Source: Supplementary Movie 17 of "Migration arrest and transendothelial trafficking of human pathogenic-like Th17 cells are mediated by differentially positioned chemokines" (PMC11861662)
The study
The authors sort CD4+ T cells from the blood of healthy human donors into subgroups by the chemokine receptors CCR6 and CCR2, perfuse them over endothelial cell monolayers in flow chambers, and test how chemokine receptors affect their behaviour.

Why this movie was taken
It is a representative experiment for one subgroup, memory CD4+ T cells negative for both CCR6 and CCR2, with no receptor inhibitor listed. The monolayer is human umbilical vein endothelial cells (HUVECs) pretreated with TNF-α plus IFN-γ for 18–20 h; the comparison is TNF-α alone. Single-panel, greyscale DIC with a 20× objective; no fluorescent marker. The protocol is 37 °C, shear stress 0.75 dyne/cm² for 4 min, then 3 dyne/cm² for 16 min. The printed clock runs from 0:00:00 to about 0:20:09; with 99 frames, that is about 12 s per frame. Flow direction is not stated. Scale bar 50 µm.

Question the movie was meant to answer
How do T cells of this subgroup behave when they meet the cytokine-treated endothelial monolayer under flow, and does this change over time?

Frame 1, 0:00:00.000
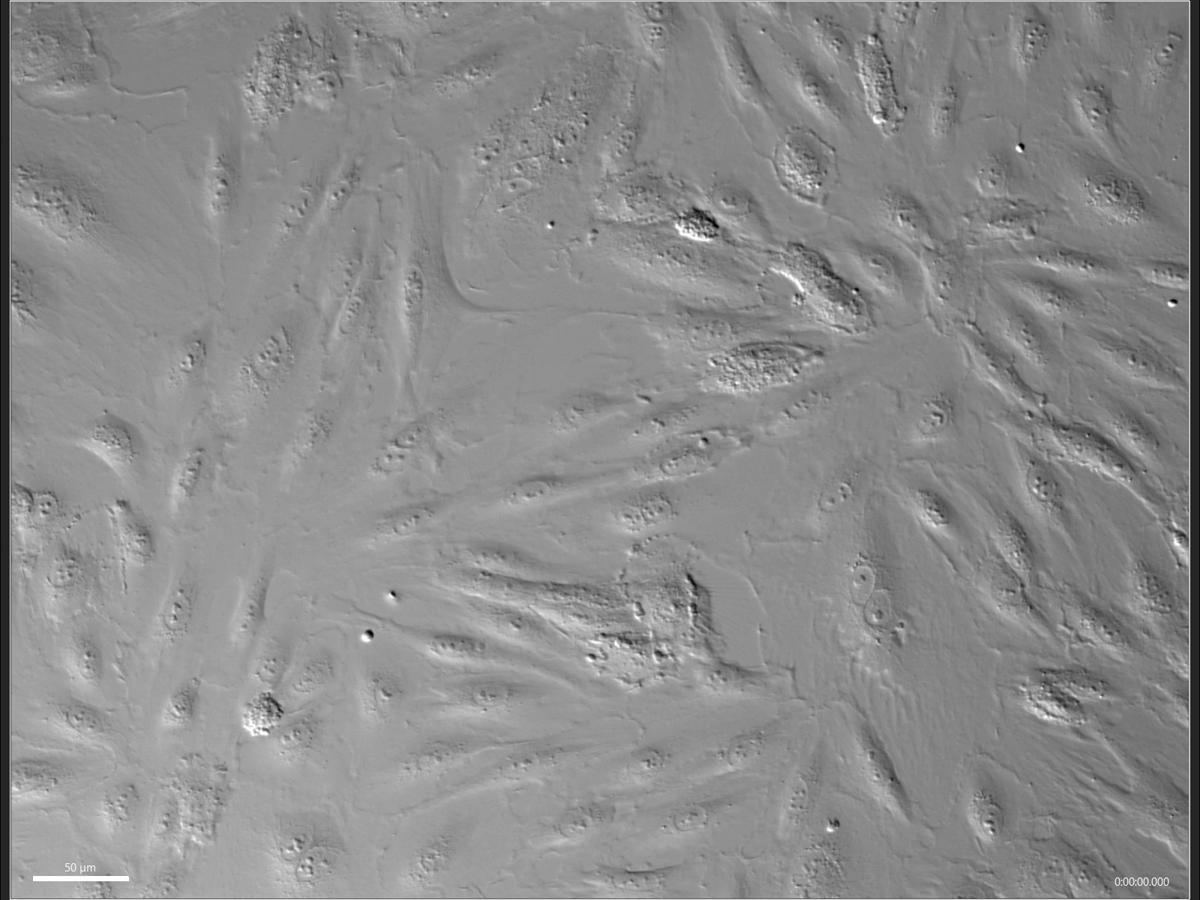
The system is an inflamed vessel wall rebuilt in a flow chamber: a HUVEC monolayer over which memory CD4+ T cells lacking CCR6 and CCR2 will be perfused. In other work, TNF-α makes endothelium display E-selectin, VCAM-1 and ICAM-1, and adding IFN-γ strongly boosts the CXCR3 ligands CXCL9, CXCL10 and CXCL11. A passing T cell is normally slowed by selectins and α4 integrins, then reads chemokine held on the endothelial surface. That signal activates its integrins, so it arrests, flattens, crawls and may squeeze through a junction. The experiment asks how far along this sequence cells without CCR6 and CCR2 get; other receptors, perhaps CXCR3, would have to supply the signal. Low shear allows capture, and the later fourfold rise tests how firmly cells hold.

At time zero the endothelium is essentially bare of T cells. The HUVECs are spread thin and largely confluent, many elongated into fans and streams, as cytokine-treated endothelium often is, with granular cytoplasm around nuclei that show nucleoli. A few thick, granular cells with raised edges are probably retracting or stressed. The handful of small, compact spheres, about 5 µm across, could be debris or the first T cells; one frame cannot tell.

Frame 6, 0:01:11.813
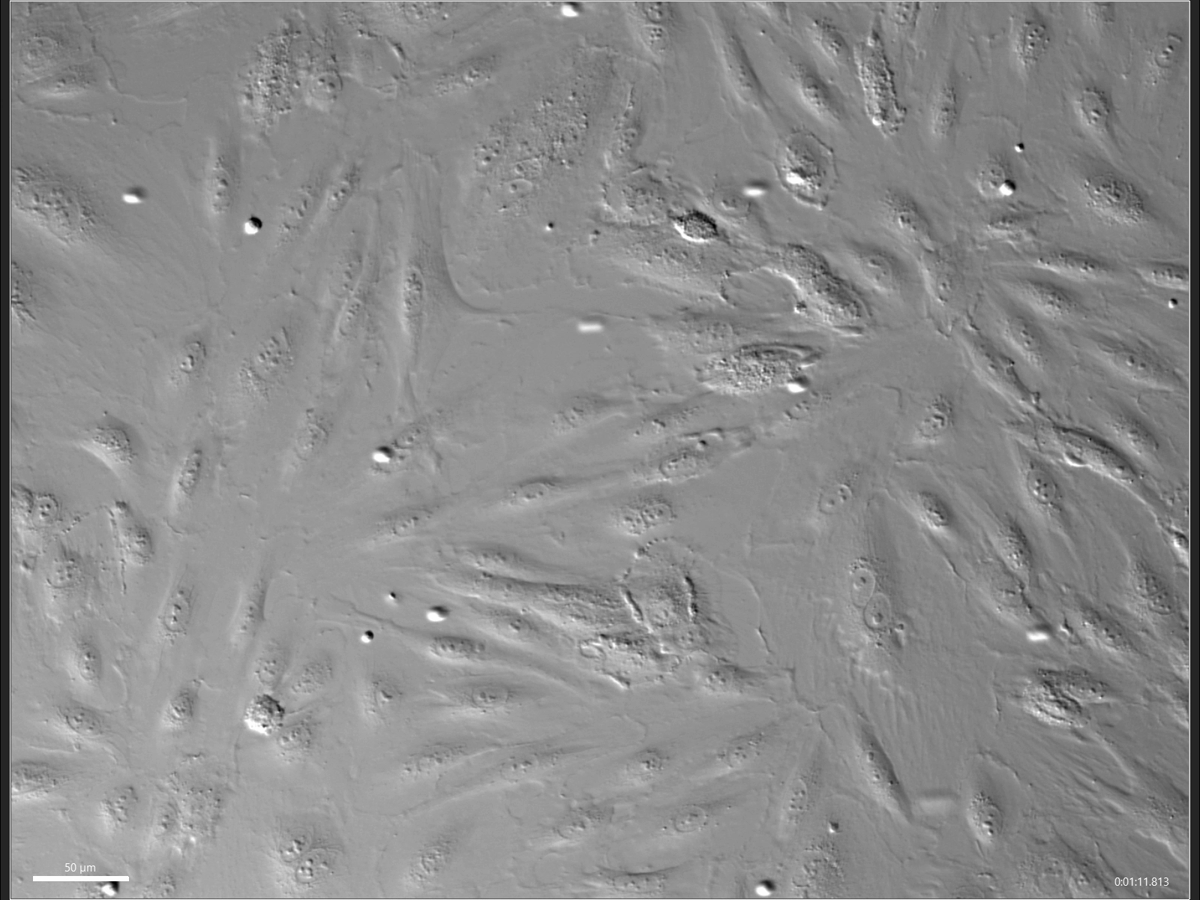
The first T cells have reached the endothelium and are being captured from flow. The wall stays empty for roughly the first half minute, a few fast smears pass at about 43–57 s, and by 1:11 about a dozen cells lie at the surface.

Their speeds differ. Several are smeared horizontally by motion during the exposure, which gives the flow axis but not its direction; the faintest are probably still drifting just above the wall. Others are sharp, rounded and roughly 8–10 µm across, so they are slow or briefly stopped. This mix fits selectin and α4-integrin tethering, but none was there one frame earlier, so rolling cannot yet be separated from firm arrest. None has clearly flattened or polarised, the usual sign of a chemokine response.

The small spheres from time zero have kept their places and are smaller than these cells, so they are probably debris. The HUVEC sheet holds, though a thick granular cell now borders a clear, rounded outline, perhaps a bleb or lamella.

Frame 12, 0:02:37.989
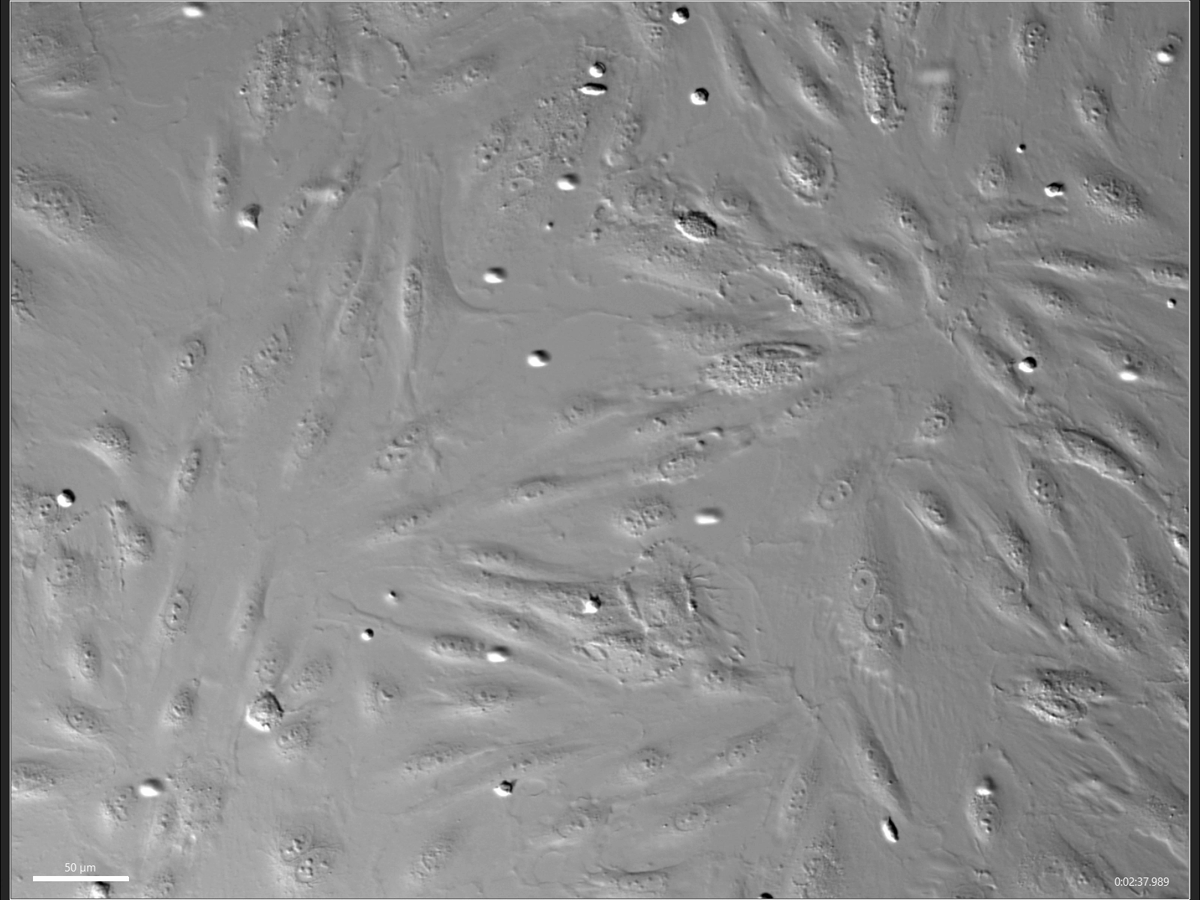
A subset of the captured T cells has now passed from transient tethering to firm arrest, and the first of them are changing shape. Most cells seen at 1:11 were gone one frame later, so those were rolling or brief contacts. Two held on through the following minute and turned from round to angular, one of them beside a HUVEC nucleus. Others stopped in turn and stayed, from about 1:26, 1:55 and 2:09. One that landed round at 1:26 had lengthened by 1:55. Another, stopped by 1:40, has elongated and shifted about 10 µm in a minute, slow enough to be early crawling.

Stopping and then polarising within about 30 s suggests integrin activation, probably by endothelium-bound chemokine read through receptors other than CCR6 and CCR2; CXCR3 is a candidate, untested here. Newcomers still stream past, so only some cells convert. All keep their high relief, so none has clearly transmigrated.

The thin lobe beside the granular HUVEC is still spread out and only slightly fainter, so it is more likely a lamella than a short-lived bleb.

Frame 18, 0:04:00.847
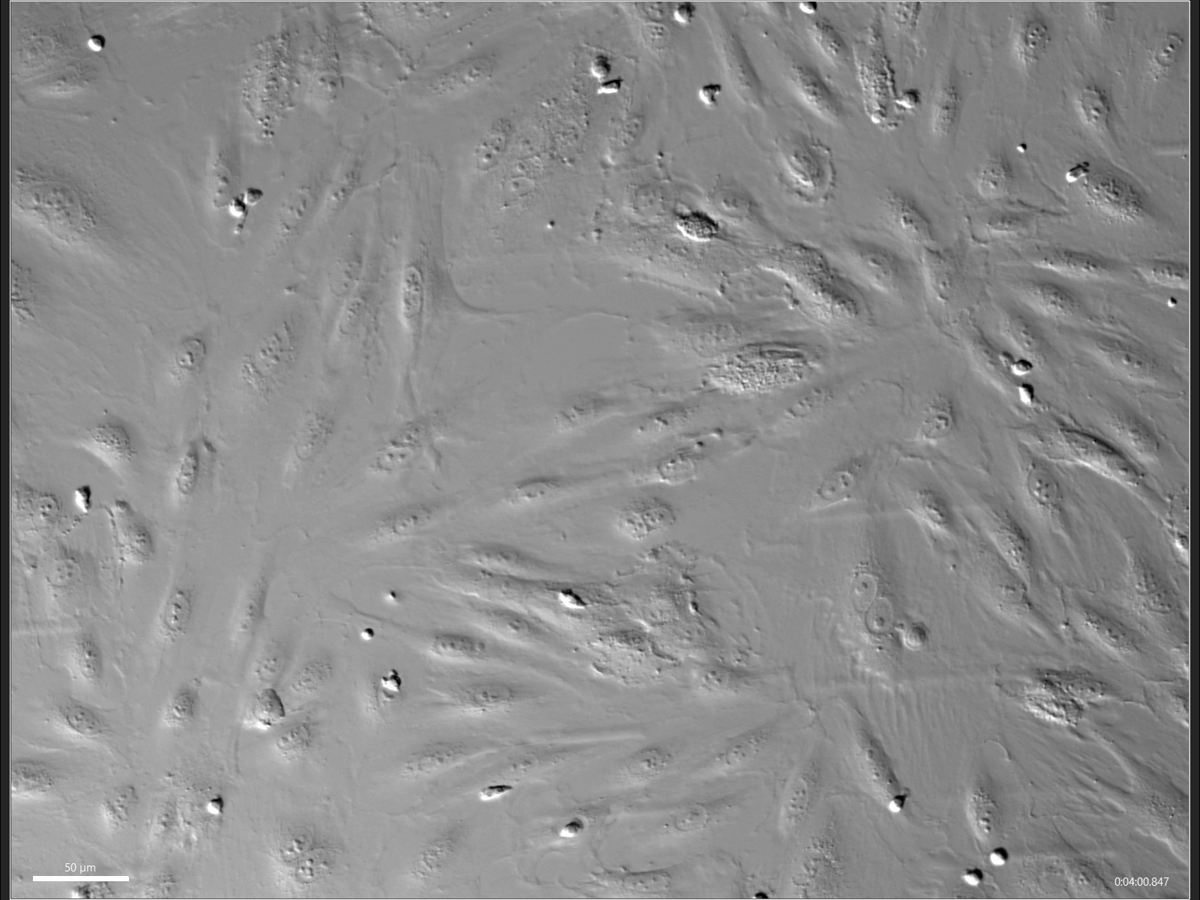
The arrested T cells are now accumulating and crawling. Sharp, adherent cells outnumber smeared, passing ones, and most of the cells in firm contact at 2:38 are still there. Several have moved 8–15 µm since then. One has crept along the edge of an elongated HUVEC across the flow axis, so it is being driven by its own motility, probably through LFA-1 and ICAM-1, rather than pushed by flow.

Capture is still selective, as some newcomers pause and leave. Others settle beside arrested cells and form pairs, which could reflect local patches of adhesion molecules and chemokine, or capture by cells already attached.

A cell that stopped beside a HUVEC nucleus by about 3:21 has kept its place while losing much of its relief. This suggests spreading or the start of transmigration, but not yet completed passage.

Long, faint horizontal streaks now cross the field, consistent with the shear step due at 4 min. Whether the cells resist it remains to be seen.

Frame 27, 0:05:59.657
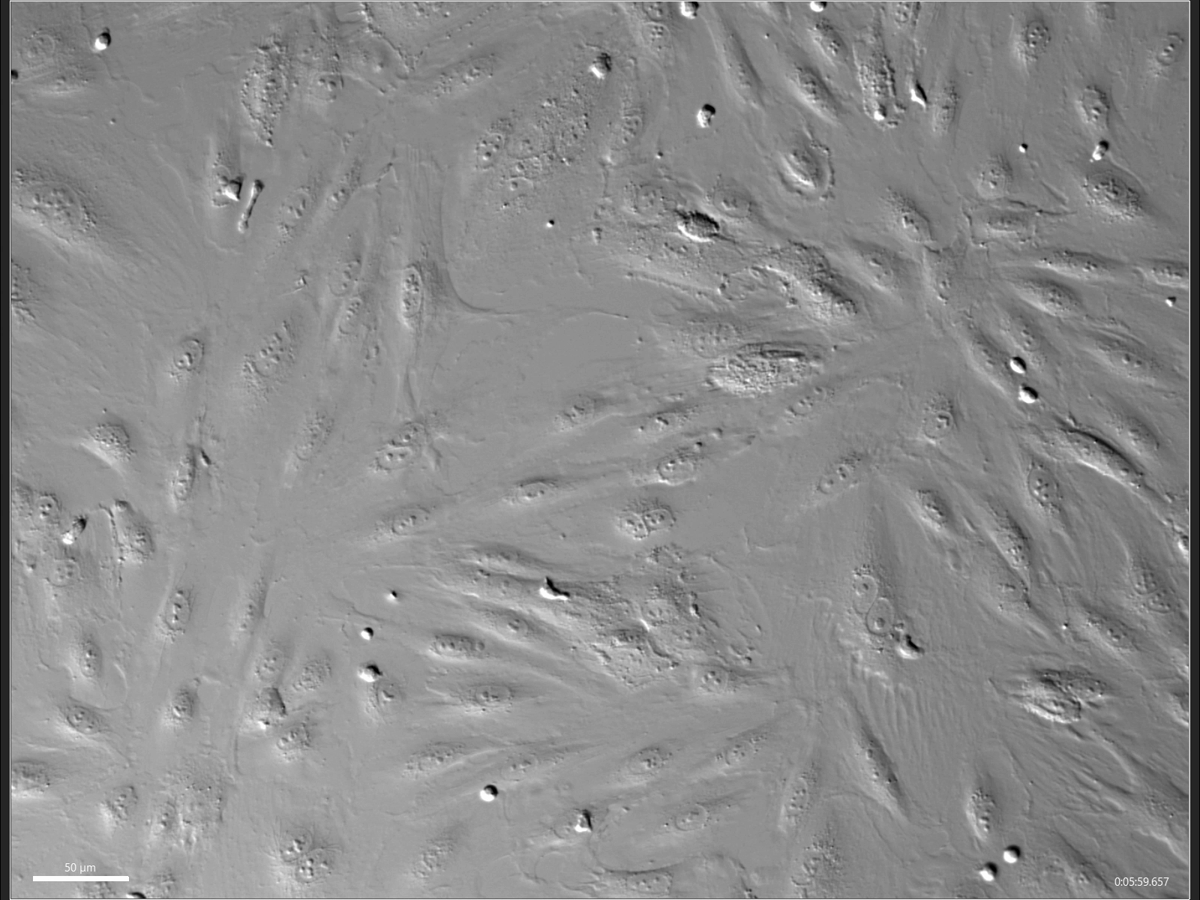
The adherent T cells are now withstanding the shear step: most of those attached at 4:00 remain, while smeared newcomers have disappeared. Higher shear probably limits new capture, although a switch to cell-free medium would look similar.

Resistance is not universal. A few weakly held cells are lost, including one member of a pair. Another stayed put until about 5:07, then appears to have moved roughly 40 µm in one frame and 18 µm in the next before leaving. Its displacement suggests that flow runs left to right.

If so, several retained cells have crept 5–10 µm upstream, favouring active crawling over drag; in other studies LFA-1 binding to ICAM-1 supports this. Another cell stretched toward a granular HUVEC, then withdrew and moved away, as if probing. One of a pair has drawn out to about 25 µm.

The low-relief cell beside the nucleus has regained strong relief, so it was probably spreading reversibly rather than starting to transmigrate. No passage is clear yet.

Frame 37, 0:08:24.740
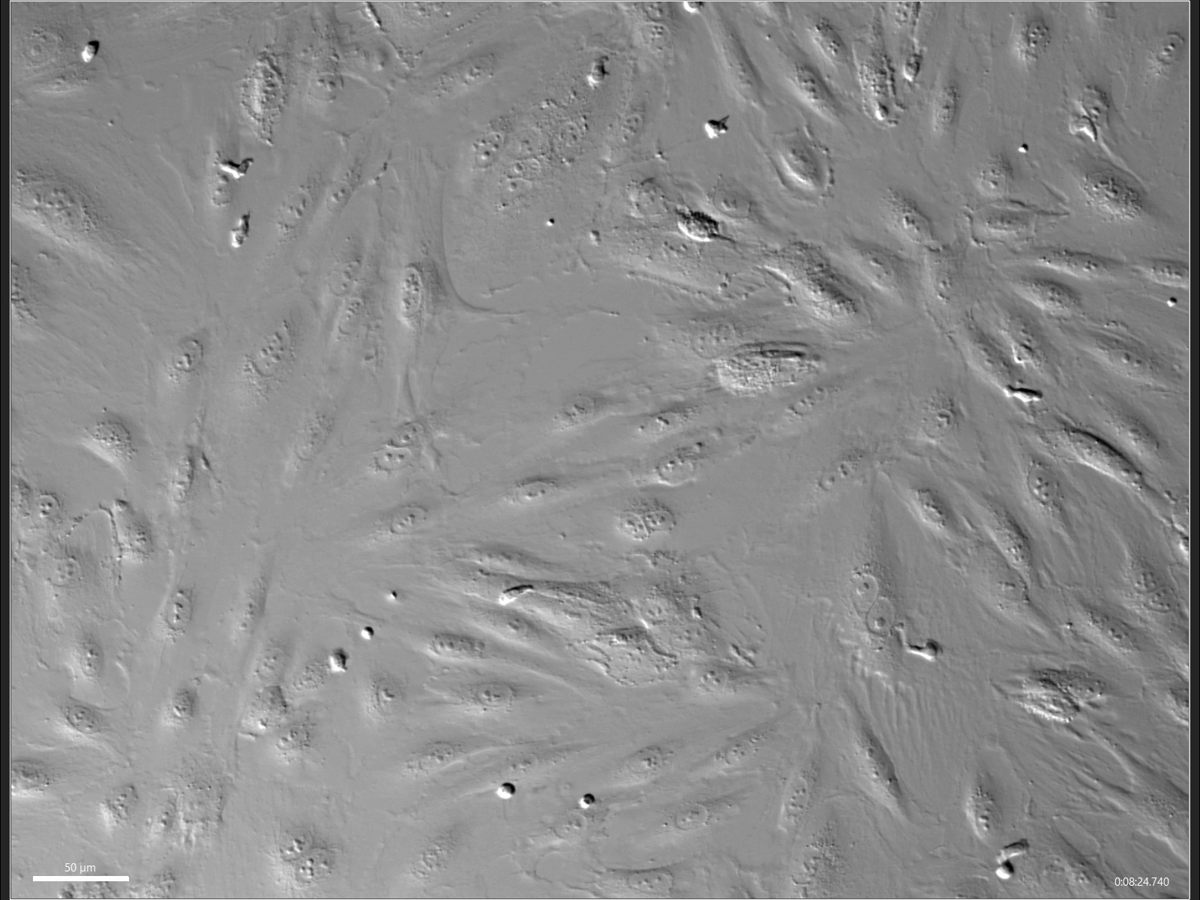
The retained T cells are now crawling strongly, and one may have begun to pass through the endothelium. No smeared newcomers appear, so the same cohort is exploring. One cell crept about 16 µm upstream and another about 17 µm along a HUVEC edge, assuming flow runs left to right. A third rounded into a smooth oval, slid about 15 µm rightward and vanished, which supports that direction; it probably lost its integrin hold.

Others stretch downstream or across flow, and one pair has separated, so shear does not dictate the path. A cell that stayed rounded drifted slowly rightward by about 9 µm, so not all have polarised.

Among the cells beside the radiating HUVECs, one of a pair lost its raised body where it sat, while its partner flattened and elongated. From about 7:25 to 8:24 the raised part shrank step by step inside a spreading flat outline, which is still there. Sudden detachment would leave nothing, so this fits the cell draining beneath the endothelium, or flattening very thinly on top. Another cell became a low, branched outline; the cell that flattened beside a nucleus earlier recovered, so loss of relief alone does not prove transmigration.

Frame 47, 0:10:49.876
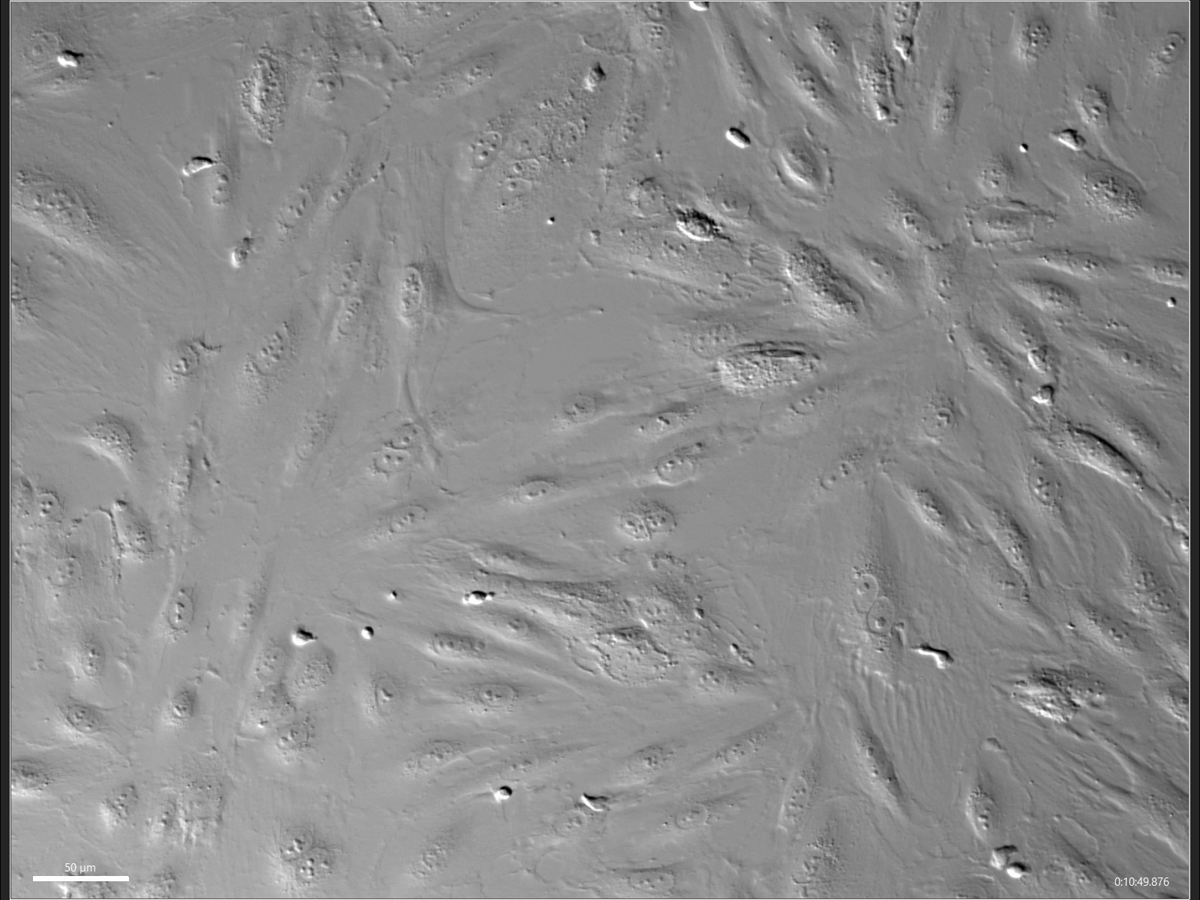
The adherent T cells are now holding firmly and migrating, with a clear upstream tendency. I see no obvious detachment of the main adherent cells and no fresh capture. Four cells crept about 11-22 µm leftward, roughly 5-9 µm/min and against the inferred flow. Drag cannot explain that, and in other work upstream crawling of CD4+ T cells on HUVECs depends on LFA-1 and ICAM-1 [PMC6527389]. The bias is not universal: one cell moved across flow, while another contracted into a smooth oval and shifted about 12 µm downstream, perhaps weakening its hold. One previously round cell has flattened, so polarisation is still recruiting slow responders.

The low, branched cell beside the radiating HUVECs has regained relief and crawled about 13 µm, so it was probably spreading rather than transmigrating. The faded pair member can be followed continuously: it became a flat outline by about 9:09, lengthened, then shifted about 9 µm toward its partner without regaining its former relief. It did not detach and is now the strongest candidate for passage. The partner has also shortened and lost relief, but remains clearly raised.

The granular HUVEC has pulled in its thin lobe and is contracting, without leaving a visible gap.

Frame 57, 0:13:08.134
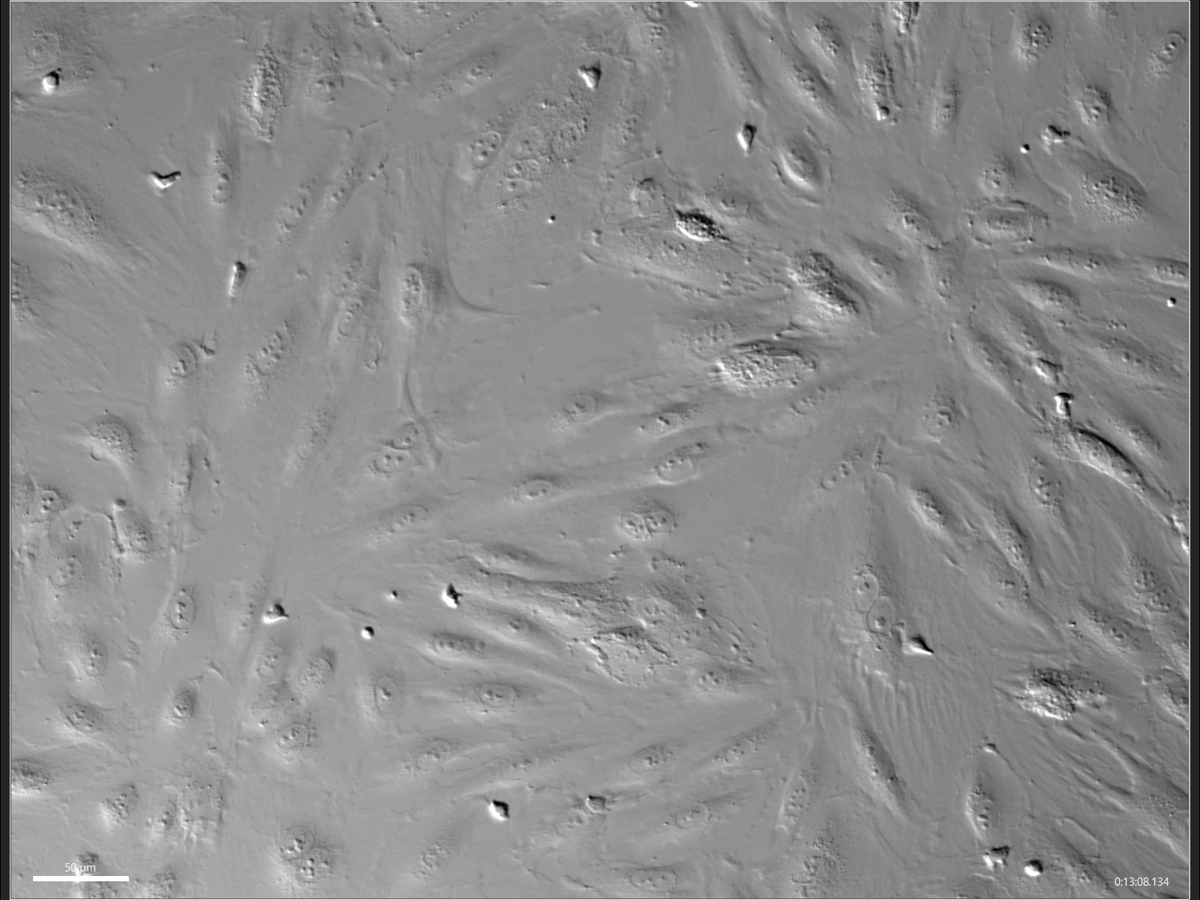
The adherent T cells are now in sustained migration: I see no clear loss of the main adherent cells within the field and no fresh capture. Three crept about 12-18 µm with an upstream component, but another went about 15 µm almost straight across flow. A crawling programme biased by shear, probably through LFA-1 and ICAM-1, fits this better than drag. One cell crawling along a granular HUVEC thinned as it reached the edge of the field, so its fate cannot be read.

The smooth oval cell that seemed to be weakening its hold has instead become angular and tapered after slipping about 5 µm downstream, so it re-polarised. Another kept a rod shape of about 20 µm until roughly 12:45, then contracted into a wedge, as actomyosin pulling in a trailing or leading end would do. A close pair has moved apart, its rounded member going downstream.

Beside the radiating HUVECs, the partner cell has regained relief and moved about 12 µm downstream, weakening the case for its passage. The faded cell nearby has regained part of its relief, so it may be bulging under the endothelium or still lie on top. Among the lower HUVECs, another T cell has flattened almost in place: spreading or early transmigration, still unresolved.

